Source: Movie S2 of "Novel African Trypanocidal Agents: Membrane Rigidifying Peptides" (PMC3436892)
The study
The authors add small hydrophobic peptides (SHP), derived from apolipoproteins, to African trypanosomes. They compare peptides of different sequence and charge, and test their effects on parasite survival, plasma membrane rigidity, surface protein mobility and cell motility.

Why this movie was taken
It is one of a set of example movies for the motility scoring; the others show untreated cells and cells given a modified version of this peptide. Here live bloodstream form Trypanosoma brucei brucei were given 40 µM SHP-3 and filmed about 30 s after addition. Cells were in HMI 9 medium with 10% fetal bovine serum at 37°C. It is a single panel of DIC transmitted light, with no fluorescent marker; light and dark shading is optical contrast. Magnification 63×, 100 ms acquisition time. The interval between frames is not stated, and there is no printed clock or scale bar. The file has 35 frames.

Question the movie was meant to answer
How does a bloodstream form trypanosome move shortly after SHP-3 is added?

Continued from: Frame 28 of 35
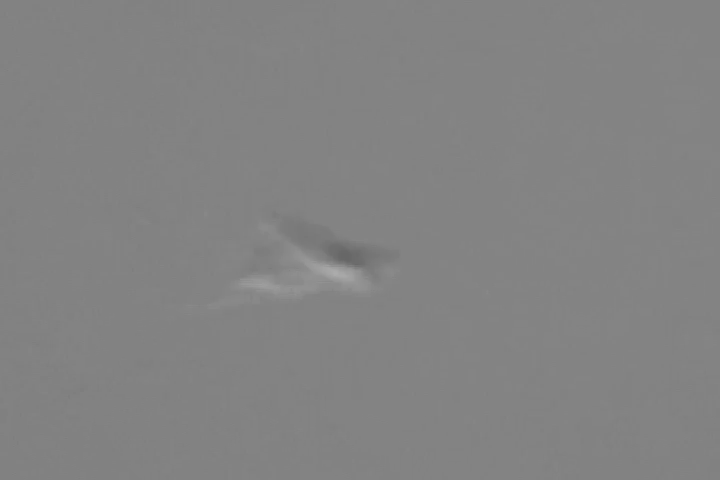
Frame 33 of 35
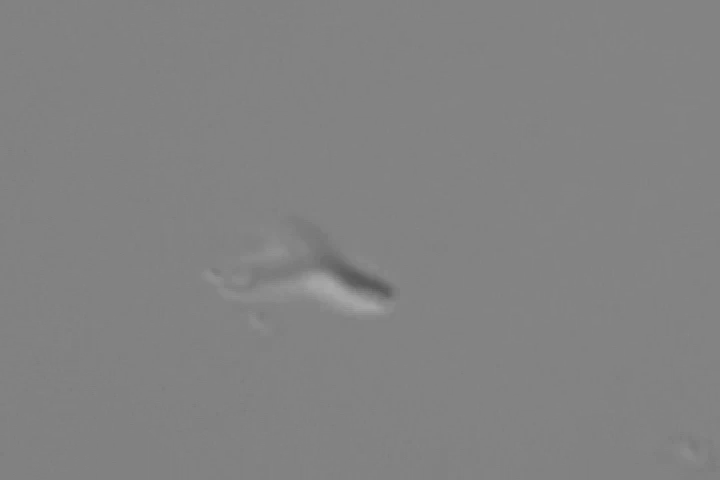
The parasite now shows the strongest evidence of net travel so far. The two particles on its slender side come back with the spacing they had before the jump, so that jump was a movement of the field, not a cut. The field moved about three quarters of a body length and the cell only about half, so the parasite gained about a third of a body length across it. From there its blunt end moves toward the slender side by another third of a body length relative to the nearby particle, gaining in every step through several changes of shape, and about as far sideways. Folding alone should give some of that back, so sustained flagellum-first propulsion is more likely. Two particles shift together during part of the drift, which argues against local flow. The sideways part is not only pivoting, because the middle of the body is displaced as well.

Bending continues alongside: a deep cup becomes an S with opposite bends, then a cup again, and finally an arch. The S fits a dynein-driven wave passing along flagellum and body, but its direction cannot be followed.

The final forked front carries a fine, looped thread, probably the anterior flagellar tip. The single body in the S and second cup favours one sweeping front over two flagella. SHP-3 has therefore not abolished beating or, probably, forward swimming in this cell.

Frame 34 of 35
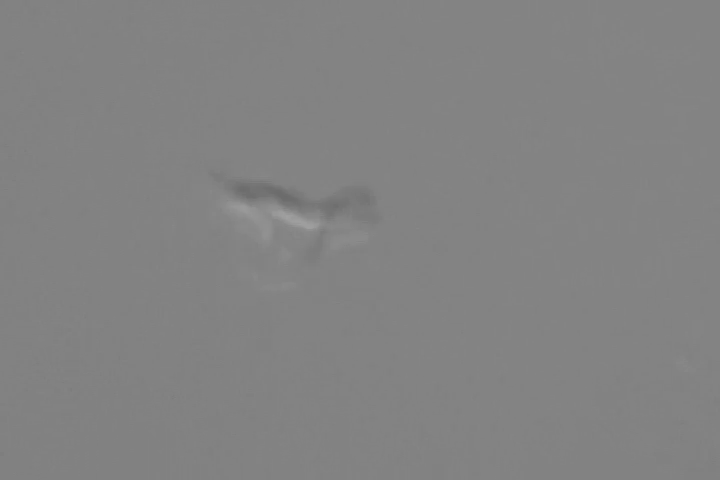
The parasite reverses its bend once more, so flagellar beating probably persists, but the forward gain seen last time is not clearly extended. The arched body becomes an S: the thick half now tilts up from a mid-body hollow, while the forward half rises and arches over near its tapered tip. The two halves have turned in opposite senses, as expected if dynein-driven bending deforms the attached body, although rolling could contribute.

Most of the cell's large sideways jump, nearly half a body length, is not swimming, because the distant particle moves almost equally far the same way. Relative to it, the blunt end shifts less than about a tenth of a body length toward the slender side, and its broad, fanned outline makes even that uncertain.

The fan may be the posterior swinging during the exposure. The faint limb and streak beneath the body may be blended from the earlier position, so they add no support for a second flagellum.

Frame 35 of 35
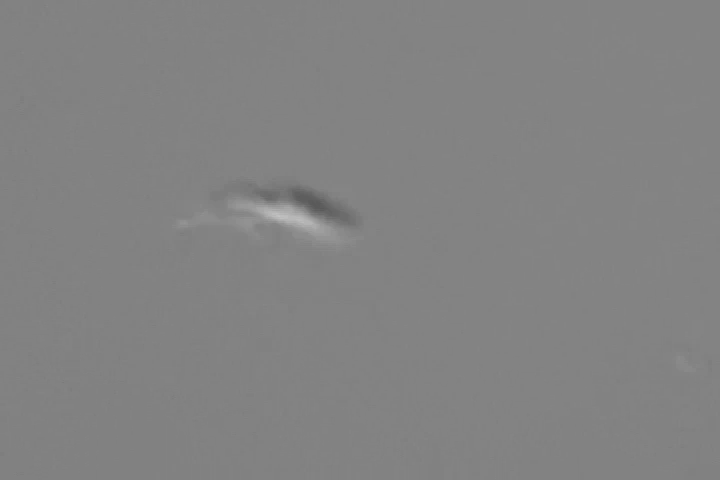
The parasite ends the movie still bending: its S shape becomes a single arch, so SHP-3 has not visibly paralysed it. The thick half tips down from its raised position while the slender end swings down on the other side. The two halves therefore counter-rotate, as expected if dynein-driven bending deforms the attached body, although rolling could contribute.

A faint, fine thread now extends ahead of the arch, probably the free anterior flagellar tip. The fan at the blunt end and the limb and streak beneath the body have gone, which supports swinging or blending over extra structures. A short spur remains, so a second flagellum is unlikely rather than excluded.

The distant particle holds still while the blunt end shifts about a tenth of a body length toward the slender side. Pivoting could explain that step alone, but no ground is clearly lost. Overall, this cell keeps an intact outline, bends vigorously and, measured against the particles, ends a little over two body lengths from where it was in frame 3, slender end leading. That is real travel, probably flagellum-first. Per frame it is no less than in the companion movie of an untreated cell, but the frame intervals are not stated, so this cannot settle whether SHP-3 changed swimming speed.

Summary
A bloodstream form trypanosome swims with one flagellum attached along its body. Dynein-driven waves, known from other work to run mainly tip to base, bend and twist the whole cell and pull it flagellum-first. The parasite kept bending throughout. With no frame interval or clock, I can time events only by frame, starting about 30 s after SHP-3 addition. It alternated between cups, arches and S shapes (frames 3–8), straightened and refolded (14–16), threw out Y-shaped fronts (19–28), and was still bending at frame 35.

Step by step, rocking and stage movement hid its progress. Measured against passive particles, the cell clearly travelled. Between frames 8 and 25, particles on both sides of it kept nearly constant spacing, while the blunt end moved about 1.2 body lengths through that array, toward the slender end. Two of those particles reappear at frame 29 with unchanged spacing, so the jump around frame 28 was a movement of the field and the two stretches can be joined. From frame 3 to frame 35 the net displacement is a little over two body lengths. Folding or uniform flow cannot readily explain this. The body did not visibly swell or burst.

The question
Shortly after SHP-3 addition, this parasite bends vigorously and swims slender end first, probably flagellum-first, with much sideways rocking. It rarely lost ground along its main course. In other work, base-to-tip beats carry trypanosomes backward, and frequent reversals make cells tumble in open culture medium (PMC3499580). Steady progress therefore suggests that tip-to-base beating dominated, though wave direction is not visible here.

The companion movies allow only a rough comparison of single cells. Over 14 frames, the untreated cell moved about three quarters of a body length relative to a particle, and this cell about 0.8–1.4. A cell given the modified peptide, described by the authors as hyperactivated, moved about as far as the untreated one in only seven frames. If the frame intervals match, which is not stated, SHP-3 had not slowed this cell at this time. The movie gives no speed or beat frequency, and one cell cannot show how a population responds.

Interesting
First, the cell held one heading through large bends until about frame 27. Its path then turned by roughly 40°, without an end-for-end tumble or a clear swing of the body axis. Balanced bending may hold a course, and a change in the beat, a roll or residual flow could shift it. I am sure of the bent path, but not of its cause. Longer tracks of many treated and untreated cells would test this.

Second, Y-shaped fronts recurred (frames 19–21, 26, 28). One sweeping front seen at several positions is likeliest. Passive particles are themselves doubled in frames 2, 12 and 23, so single video frames do overlay different moments, and single-body phases intervened; a dividing cell with two flagella is less likely. Where the particles are sharp, as in frames 19, 21 and 26, the two arms must come from the cell's own movement or anatomy. Millisecond exposures, or a fluorescent paraflagellar rod marker, would decide.

Third, broad, notched phases came and went (frames 14, 16, 24–25). They may report twisting along the attached flagellum, or rolling, which would mean that the cell still deforms flexibly despite any membrane change. I am moderately sure that they are reversible, but defocus could contribute. Fast three-dimensional imaging with a labelled flagellum would separate twist, roll and focus.

